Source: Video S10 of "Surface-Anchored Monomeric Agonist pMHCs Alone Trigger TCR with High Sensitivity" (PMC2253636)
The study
The authors place mouse CD4+ T cells on artificial surfaces or on real antigen-presenting cells carrying a known peptide antigen, and test what is needed at the contact for the T cell receptor to start signalling.

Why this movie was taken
It is part of a test of the role of the actin cytoskeleton. CH27 cells (a mouse B-cell lymphoma line used as antigen-presenting cells) were pulsed for 1 h with 1 µM FITC-labelled MCC peptide, the antigen these T cells recognise, and attached as a layer on poly-L-lysine-coated glass. AD10 TCR transgenic T cells, loaded with the calcium dye fura-2 and treated for 1 h with 10 µM cytochalasin D, which depolymerises actin, were then introduced. A companion movie shows untreated T cells. Single panel; pseudocolour shows intracellular calcium level (fura-2 340/380 nm ratio); no colour key is given. The methods give 5 s between images for calcium imaging, at 25 °C with a 40× objective; playback is 50 times real time. No clock or scale bar.

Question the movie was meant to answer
Does intracellular calcium change in cytochalasin D-treated T cells on antigen-pulsed cells, and if so when and in which cells?

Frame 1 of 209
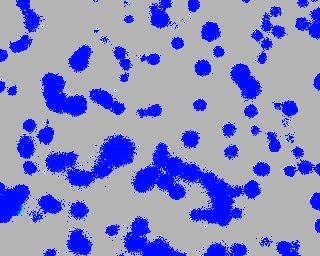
AD10 T cells carry a receptor specific for MCC peptide, which the CH27 B cells beneath them display on MHC class II. In untreated T cells, receptor engagement is known to start a kinase cascade through Lck, ZAP-70 and LAT that activates PLCγ1. The resulting IP3 empties the ER calcium store, and calcium then enters through plasma-membrane CRAC channels. Actin normally lets the T cell crawl, spread over its partner and move receptor microclusters. Cytochalasin D blocks filament growth, so the experiment asks whether a T cell without a working actin cytoskeleton can still turn contact with antigen into a calcium rise.

At this point the cells are almost all at one uniform ratio, most likely resting calcium, although no key confirms this. The only exception is a small patch at the edge of one cluster, too limited to count as a response by a whole cell. Either the T cells have not yet engaged antigen productively, or they have and signalling has not reached calcium release. Many cells are round and single, while others lie in clumps where individual borders are lost. The CH27 layer is not separately marked, so T cell–CH27 contacts cannot be identified here, and some of the fainter, speckled objects may be CH27 cells or weakly loaded cells.

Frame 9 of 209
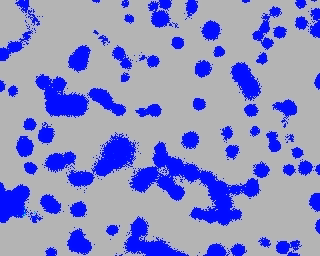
The T cells stay at the low, presumably resting, calcium ratio over these roughly 40 s, so no cell has yet turned antigen contact into calcium release. The small raised patch at the edge of one clump shrinks to a few pixels without spreading through a cell. It was therefore probably not the start of a response, and may be ratio noise where dye signal is weak.

What changes is how the cells sit. In one clump, a single merged outline resolves into two round cells side by side, the outer one shifting away over successive frames. Near one corner of the field, a dye-filled cell disappears, leaving only scattered signal. With actin filament growth blocked, these movements are more likely passive, with loosely held cells settling, rolling or being carried by fluid, than crawling. Most single cells stay round and nearly in place, which fits impaired motility, though without the untreated movie that cannot be credited to the drug.

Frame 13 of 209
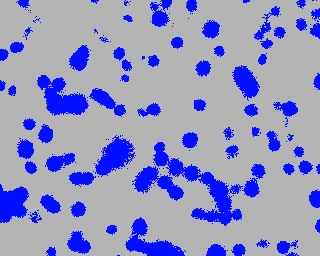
The T cells still hold their low, presumably resting, calcium ratio about a minute into the recording. No cell has risen, and the raised patch at the clump edge is almost gone. It vanishes just as outlines tighten across the field, so it may simply have dropped below the display cutoff, as a faint, weakly dye-filled object would. Store release and CRAC entry in a responding T cell would be expected to raise the ratio through the whole cell, and nothing like that appears. This could mean that cytochalasin D blocks signalling, but the T cells may also not yet have made productive contact, or may still be in the delay before calcium release, which is probably longer at 25 °C.

The long clump now resolves into a chain of round cells that barely move. Outlines tighten and faint cells break up across the field, so focus or the ratio cutoff is likelier than cells shrinking or detaching. The corner cell that disappeared may share that cause. The two cells that separated earlier were already parting before outlines tightened, so that movement still looks real.

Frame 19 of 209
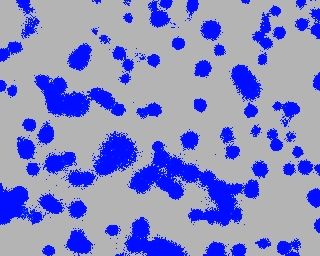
The T cells still show no calcium rise about 90 s into the recording. Every cell, single or clumped, stays at the low ratio, and the faint speckle inside the largest clumps and at the clump edge that was raised at the start is too slight and scattered to be a response. Store release followed by CRAC entry should raise the ratio across a whole cell, so either signalling has not reached that step or the drug is blocking it. The lack of a response so far cannot separate these.

Most cells stay where they were, with no crawling or spreading that would suggest an active search for antigen. One exception is the upper cell of a pair just above the long chain, which has been drawing toward its partner in small steps and has now moved about a third of its diameter since the start, probably by passive rolling. The chain of round cells merges again and faint cells fill in, but outlines blur across the whole field together, which fits focus or the ratio cutoff rather than adhesion. The corner cell that seemed to disappear returns as outlines widen, so it was probably never lost. The two cells that parted at frame 9 remain distinct lobes despite the wider outlines, so they did move.

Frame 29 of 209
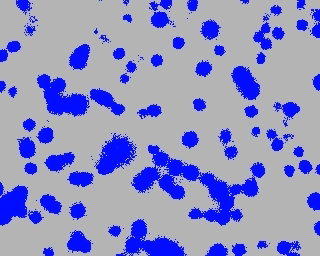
The T cells remain at the low, presumably resting, calcium ratio about 140 s into the recording, so no cell shows the cell-wide rise expected if IP3 emptied its ER store and CRAC channels opened. A raised patch flares at the edge of the left-hand clump about 115 to 125 s and has faded by about 130 s. It sits at the same place as the patch seen at the start, so one faint object there, perhaps a weakly dye-filled or damaged cell, is likelier than noise that happened to strike twice. It never spreads through a cell.

Most cells hold position and stay round. The upper cell of the pair above the long chain keeps approaching its partner and nearly touches it by about 120 s, having covered roughly half its own diameter since the start. The cell at the upper end of the chain shifts by less than a cell diameter. Both move in small steps, which could be passive rolling or settling and does not show crawling. Outlines then sharpen across the whole field at once, so the clearer gaps in the chain are probably focus or the ratio cutoff again. The longer silence fits a drug block, but unconfirmed antigen contact leaves failed engagement or a long delay equally open.

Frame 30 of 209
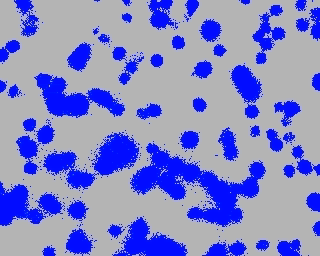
The T cells make no detectable calcium response in this 5 s step, about 145 s into the recording. Every cell, single or clumped, stays at the low, presumably resting, ratio, and not even a small raised patch appears, so there is still no sign of ER store release or CRAC entry in any cell.

The cells keep their positions, yet nearly all outlines widen together: gaps in the long chain close, a neighbouring pair fuses into one outline, and faint cells fill in. Active spreading or new adhesion would have to happen in isolated and clumped cells simultaneously within 5 s, which is implausible with actin filament growth blocked. A focus or ratio-cutoff shift explains it better, and the quick reversal of the sharpening seen by frame 29 strengthens that reading. Outline changes therefore cannot be used to judge T cell–CH27 contact here.

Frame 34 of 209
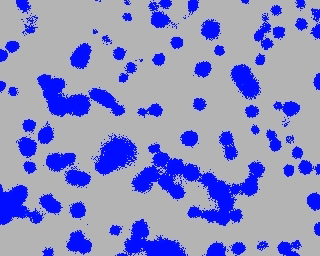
The T cells still make no detectable calcium response about 165 s into the recording. Every cell and clump stays at the low, presumably resting, ratio, with no raised patch even at clump edges. The single displayed level could hide small calcium changes, but a full store release followed by CRAC entry should still stand out.

The steady low ratio also suggests that an hour in cytochalasin D has not made these cells generally leaky to calcium. Their pumps are probably still holding resting calcium, so a missing response is less likely to reflect dying cells, although the movie does not test whether their stores can still release calcium.

The cells do not crawl. Gaps reopen in the long chain as outlines tighten across the field, again a focus or ratio-cutoff effect rather than loss of adhesion. By contrast, the pair just above the chain stays joined through the tightening, so its upper cell really has rolled or settled against its partner. That contact brings no calcium rise yet, but neither cell's type is known. Drug block, failed antigen engagement and delay all remain possible.

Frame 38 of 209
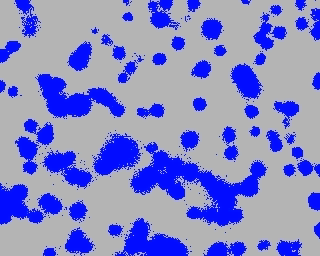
The T cells still show no calcium rise about 185 s into the recording. Every cell and clump stays at the low, presumably resting, ratio, so there is no sign of the ER store release and CRAC entry that productive TCR signalling should trigger. The silence is now longer, but antigen contact remains unconfirmed, so drug block, failed engagement and delay stay open.

One pair of cells near the long chain does come apart. The upper cell shifts away by roughly a quarter of its diameter, and the gap persists in the last step even as outlines elsewhere widen and close the chain's gaps. A focus or ratio-cutoff change would have rejoined this pair, so here the cells probably moved. The small shift, without a sustained crawl, suits a loosely held cell rolling or drifting without working actin, though whether its partner is a T cell or a CH27 cell cannot be told. It carries no calcium change in either cell.

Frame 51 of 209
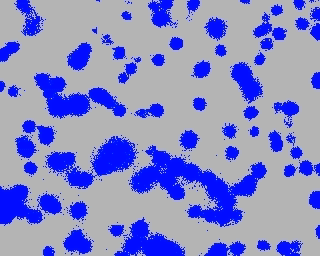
The T cells still make no detectable calcium response about 250 s into the recording. Every cell and clump stays at the low, presumably resting, ratio, with only scattered flecks in the largest clump. ER store release and CRAC entry are still not evident in any cell, but drug block, failed antigen engagement and delay all remain possible.

Several cells do shift against their neighbours. The upper cell of the pair near the long chain moves slightly farther off, then stops. A small clump opens into separate round cells by about 220 s and stays open, and a large oval body gradually becomes two-lobed, probably two cells sliding or turning against each other. These changes outlast the outline flicker, so they are probably real, though passive rolling explains them as well as active movement.

One rounded cell loses its pointed tip while a faint projection appears on its other side, toward a neighbour. This could be the cell turning, a membrane bleb or attached debris; it is not clear evidence of an actin-driven protrusion, and no calcium rise follows.

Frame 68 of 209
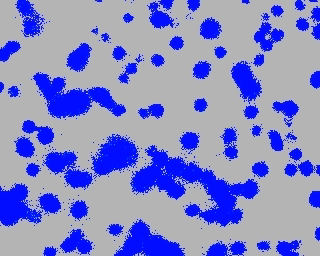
The T cells still make no detectable calcium response about 335 s into the recording, even as several change neighbours. Every cell and clump stays at the low, presumably resting, ratio, so there is no sign of the store release and CRAC entry that TCR signalling should trigger.

In one small group, an elongated body separates into two rounded cells by about 305 s, and these settle with two others into a ring around a narrow gap. Elsewhere, a cell leaves the end of the long chain. In the last 15 s the pair above the chain, which touched and parted earlier, comes nearly into contact again, so its upper cell is moving back and forth and not travelling away. The ring develops progressively, so outline flicker does not explain it. With actin filament growth blocked, rolling and loose adhesion are likelier than crawling.

New neighbours and a renewed contact therefore bring no immediate calcium rise, but cell identities are unknown: these could be T cell–T cell contacts with no antigen presented. Drug block, failed engagement and delay stay open, though a short delay is becoming less likely.

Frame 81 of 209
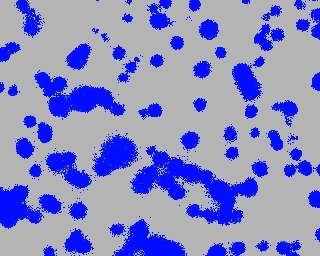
The T cells still make no detectable calcium response about 400 s into the recording. Every cell and clump keeps the low, presumably resting, ratio, so there is no sign of ER store release or CRAC entry, even where cells rearrange.

In the bent clump, where two cells parted in the first minute, a large body slides progressively along its neighbour. The notch between them fills by about 370 s, and a round cell becomes distinct at the trailing end by 400 s. Below it, two cells joined by a thin dye-filled bridge lose that link as the larger one turns upright, and a nearby oval body tilts. The steady progression argues against outline flicker. With actin filament growth blocked, loose rolling and sliding remain likelier than crawling, and the bridge could be a membrane tether or just blur between near neighbours.

Prolonged contact within clumps is still not followed by a calcium rise, making a short delay less likely. Without identified T cell–CH27 pairs, a drug block still cannot be separated from failed engagement.

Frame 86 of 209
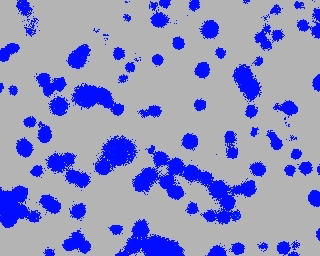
The T cells still make no sustained, cell-wide calcium response about 425 s into the recording. There are two weak hints. The small cell that ends the lower row of the long, branched chain begins to fleck above the resting ratio at about 415 s and still does so at 425 s, over no more than a quarter of its area. Separately, a sparse fringe of raised pixels shows on the round cell at the end of the bent clump at about 420 s and is gone 5 s later. Small local calcium leaks are possible, but ratio noise where dye is dim is likelier, since store release with CRAC entry should raise the whole cell.

The fringe appears as that round cell separates from the larger body. The junction thins from about 415 s, before outlines tighten across the field, so some real loosening is likely, although the cell itself barely moves. The pair above the chain touches again in the last step even as outlines shrink, so its upper cell has rolled back once more. Weak adhesion without actin would explain both. Neither contact is known to be T cell–CH27, so drug block and failed engagement remain unresolved.

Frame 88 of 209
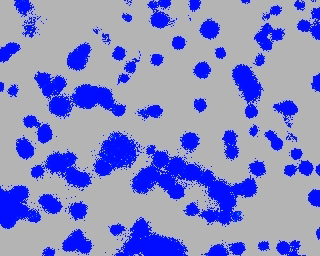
The T cells still make no clear calcium response about 435 s into the recording, but the small cell at the end of the lower row of the branched clump that the long chain forms is worth following. The flecks it has shown since about 415 s are strongest at about 430 s, over roughly a third of its area, and weaker 5 s later. A small or starting calcium release is possible. However, the cell is dim and speckled, and the rise does not fill it, so noise from weak dye signal is likelier. Full ER store release with CRAC entry should lift the whole cell and hold it there. Faint flecks in the largest round body suggest the same kind of noise.

The cells otherwise hold position. Gaps in the clump fill as outlines widen across the field, again probably focus or the ratio cutoff rather than adhesion. The pair above this clump shows a thin gap at 430 s and touches again at 435 s, its cells staying about one diameter apart between centres, so it is at most loosely joined. Drug block and failed engagement both remain open.

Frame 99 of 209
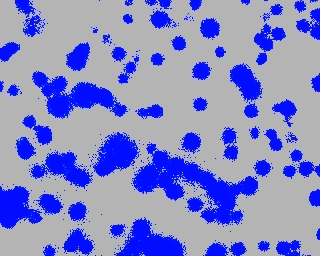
One T cell, the small one ending the lower row of the branched clump, keeps a weak, speckled calcium signal from about 415 to 485 s, covering up to about half its area near 460 s, then is almost back at the resting ratio by 490 s. Its persistence for more than a minute within a single cell weakens my earlier reading of brief noise. A small store release with little CRAC entry, cleared by the calcium pumps, could explain it. But another dim cell, at the edge of the left-hand clump, flecks for about 25 s from about 445 s, and speckle rises elsewhere in the field over the same period. That shared timing favours poor dye signal, perhaps in cells in poor condition.

All other cells stay at the low ratio, so there is still no strong or sustained response. The pair above the branched clump stays in contact or very nearly so throughout, its longest contact so far, and neither cell rises. Since T cell–CH27 contacts are unidentified, drug block and failed engagement both remain open.

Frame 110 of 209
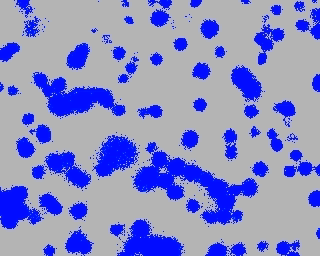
The T cells still make no clear calcium response about 545 s into the recording, even where neighbours come into broader contact. In the clump with a round cell beside a large curved body, the body shifts toward the round cell over about 500 to 520 s. The two then form one continuous outline that holds even as outlines elsewhere tighten, so this is real movement rather than flicker. Rolling or settling could bring the cells together without actin filament growth. Neither partner rises in calcium over the next 25 s or so, but that is brief and the pair may not be a T cell and a CH27 cell.

Nearby, a small cell separates from an oval one, leaving a dye-filled speck between them, perhaps a tether remnant or debris. The large speckled body shows only scattered raised pixels, most likely ratio noise. The small cell with the weak earlier rise stays at the resting ratio, so that rise did not lead to sustained CRAC entry. Drug block and failed engagement remain open.

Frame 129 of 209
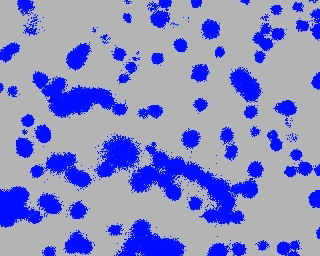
The T cells still make no clear calcium response about 640 s into the recording. Nearly every cell and clump stays at the low, presumably resting, ratio. The dim cell at the edge of the left-hand clump flecks again for about 10 s near 550 s without filling, so ER store release and CRAC entry are still not evident in any cell. The small cell that rose weakly earlier has not risen again, and it fills in more evenly at the low ratio.

The pair above the long chain remains in contact but keeps changing it. The two touching cells become one continuous outline by about 590 s. They then narrow at the junction and by 640 s hang by a thin link, as the upper cell shifts up and to one side by roughly a third of its diameter. The merging may be partly outline flicker, but the shift is real movement. At the base of the large speckled body, a round cell also becomes more distinct. Both changes suit weak adhesion and passive rolling without actin filament growth.

Over ten minutes of silence makes simple delay less likely, but drug block and failed antigen engagement remain unresolved without identified T cell–CH27 pairs.

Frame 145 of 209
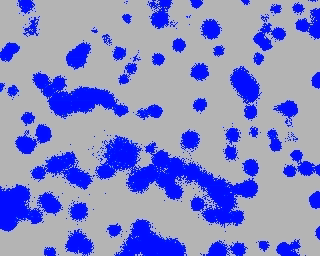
The T cells still make no detectable calcium response about 720 s into the recording. Every cell and clump stays at the low, presumably resting, ratio, so no cell shows the sustained rise that ER store release and CRAC entry should give.

The pair above the long chain, last seen joined by a thin link, keeps changing its contact. The upper cell swings back across its partner, the two line up and share a broad junction by about 680 to 705 s, and by 720 s they are apart, with the upper cell now offset to the other side. The reversal of direction looks like a loosely held cell rocking or rolling. It does not resemble the stable, spreading contact that T cells with working actin are known to form on antigen-bearing cells.

These two cells have been touching, or nearly so, for most of the five minutes since about 425 s, and neither has risen in calcium. Too little time in contact is therefore an unlikely explanation for this pair's silence. But their identities are unknown and may not include a CH27 cell, so drug block and failed engagement remain open.

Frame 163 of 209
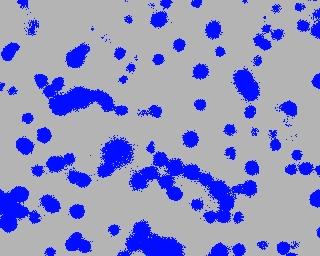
The T cells still make no detectable calcium response about 810 s into the recording. Every cell and clump stays at the low, presumably resting, ratio, and the faint flecks in the largest speckled body and the branched clump come and go without filling a cell. No cell therefore shows the sustained rise expected from ER store release and CRAC entry.

The pair that had been rocking against each other now parts further. The upper cell moves away in small steps by roughly a third of its diameter, and the gap persists even when outlines elsewhere widen. Their contact was evidently not stable, which fits weak adhesion without actin filament growth, and neither cell's calcium rises afterwards.

The small cell that rose weakly earlier, ending the lower row, looks separate only in the last 15 s, as outlines tighten across the field, so real detachment is uncertain. Drug block and failed antigen engagement still cannot be separated.

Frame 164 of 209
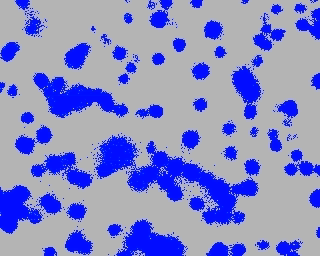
The T cells make no detectable calcium response in this 5 s step, about 815 s into the recording. Every cell and clump stays at the low, presumably resting, ratio. The slightly raised flecks in the large speckled body and the neighbouring branched clump are scattered single pixels, more like ratio noise than the cell-wide rise expected from ER store release and CRAC entry.

The cells hold their positions while nearly all outlines widen together, in isolated cells as well as clumps. Gaps in the branched clump fill with speckle, and the small cell ending its lower row meets its neighbour again without clearly moving. Its separation in the last note was therefore probably a focus or ratio-cutoff effect, not detachment. Simultaneous spreading within 5 s is implausible with actin filament growth blocked, so these joined outlines are not evidence of new adhesion, and the step does not help separate drug block from failed antigen engagement.

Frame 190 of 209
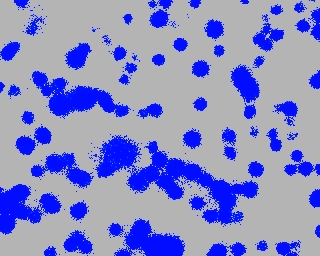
The T cells still make no clear calcium response about 945 s into the recording, with nearly all at the low, presumably resting, ratio. The exception is the small cell ending the branched clump's lower row, which flecks above rest from about 835 s, most strongly around 880 to 930 s, over about a third of its area at most. It is the cell that rose weakly earlier. A repeated small store release is possible, but its signal breaks up as the flecks appear and never fills the cell. Sparse flecks are also commoner across the field than at the start, so weak or fading dye or a failing cell remains likelier than store release with CRAC entry.

Above that clump, the pair that had rocked and parted draws together yet again. The upper cell moves toward the lower by nearly half its diameter, mostly after 900 s, until only speckle divides them. Its repeated return to a partner that barely moves suggests a loosely held cell rolling within a small range, which needs no actin, and neither cell rises in calcium. At one corner a dim cell progressively thins to scattered signal, perhaps losing dye or lifting out of focus. Drug block and failed antigen engagement remain unseparated.

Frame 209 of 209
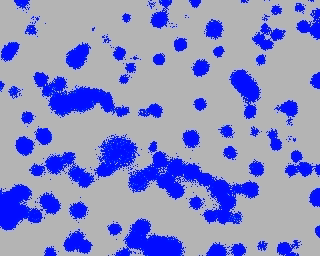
The T cells end the recording, about 1,040 s in, without a cell-wide calcium rise in any of them. The small cell at the end of the lower row keeps flecking, about as strongly at 965 to 985 s as before, then more weakly, and never fills. The ER store release and CRAC entry expected of productive TCR signalling never become evident.

The pair above the branched clump completes its latest approach, touching by about 990 s. The upper cell then moves back by more than half its diameter, leaving a clear gap by 1,040 s. Outlines tighten too, but its centre shifts, so the separation is real. Repeated touching and parting suits weak adhesion without actin filament growth, and neither cell's calcium rises.

The dim corner cell gathers into a smaller, denser body, so my suggestion that it was losing dye now looks less likely than a focus or position change.

About 17 minutes of silence fits an actin requirement for signalling. In the companion movie most untreated cells rise within minutes and many stay raised to the end, so the silence here is unlikely to be mere delay. In another companion, treated cells rise strongly when their receptors are crosslinked by antibody, so the drug leaves calcium release and entry working. What this movie alone cannot show is whether these T cells ever engaged the antigen.

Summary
AD10 T cells should detect MCC peptide on CH27 cells through their receptor. Signalling through Lck, ZAP-70, LAT and PLCγ1 is known to empty the ER calcium store and open CRAC channels, raising calcium throughout the cell. Here, with cytochalasin D blocking actin filament growth, no cell showed such a rise in about 1,040 s. Nearly all stayed at one low, presumably resting, ratio. A raised patch at one clump edge was present at the start, faded by about 60 s and flared again at about 115–125 s. One small, dim cell flecked weakly at about 415–485 s and again from about 835 s to the end, without filling, while sparse flecks became commoner across the field. Cells did not visibly crawl or spread. Some shifted, probably passively: two cells parted in the first minute, a group formed a ring by about 335 s, and in one pair above the long chain the upper cell repeatedly rolled against its partner and away again. That pair was in contact at about 145–165 s, for most of about 425–720 s, and again near 990 s. Outlines that widened and tightened across the field were probably focus or ratio-cutoff changes.

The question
No clear calcium response appears in any treated cell at any time. Frames 1, 30, 81, 129 and 209 show the same low ratio across single and clumped cells; the only recurrent exceptions, the clump-edge patch in frames 1–9 and 24–26 and the dim cell in frames 84–98 and about 168–209, are small or weak and patchy. The companion movies sharpen this. In untreated cells on the same kind of layer, about three quarters of the visible objects were mostly raised by about 150 s, and individual cells stayed raised for minutes, to the end. A missed brief response or a long delay is therefore unlikely here. Treated cells rose almost together after antibody crosslinking of their receptors, so their stores and entry channels still work. The block thus lies upstream of calcium release, at antigen engagement or early signalling. Other work supports both levels: on anti-CD3 surfaces, cytochalasin D impairs early as well as late T cell signalling, and inhibiting Arp2/3 alone lowers PLCγ1 phosphorylation [PMC4355629]. This movie cannot choose between them, because T cells and CH27 cells cannot be told apart and cells are already in place at frame 1. Colour scaling may also differ between movies.

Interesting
1. One small, dim cell's weak signal recurs after several minutes at rest. It could be partial store release without CRAC entry, or poor dye signal in a failing cell. Speckle elsewhere tends to rise at the same times, which favours the second. Confidence in a true calcium signal is low. Separate 340 and 380 nm traces, a viability dye and calcium-free medium would test this.

2. One pair touches, rocks and parts several times, including about five minutes near or in contact, without a calcium rise. One cell moves over about half a diameter while its partner barely moves, as if loosely held or tethered. Actin may be needed to stabilise such contacts, perhaps by supporting integrin adhesion. I am confident that this contact is unstable, but unsure that the drug is the cause or that the partner carries antigen. Labelling each cell type, comparing contact lifetimes with and without drug, and forcing contact with a micropipette would separate failed adhesion from failed signalling.

3. Flecks above the resting level become commoner nearly everywhere, from under 0.1% of cell interiors at the start to about 1–3% late on, and most in dim cells, cell rims and the largest round body, which turns grainy. Fading dye is the likeliest cause, though a slight general rise in ratio cannot be excluded. The trend is clear; the cause is unknown. Raw intensities, z-stacks and a CH27 marker would distinguish these.

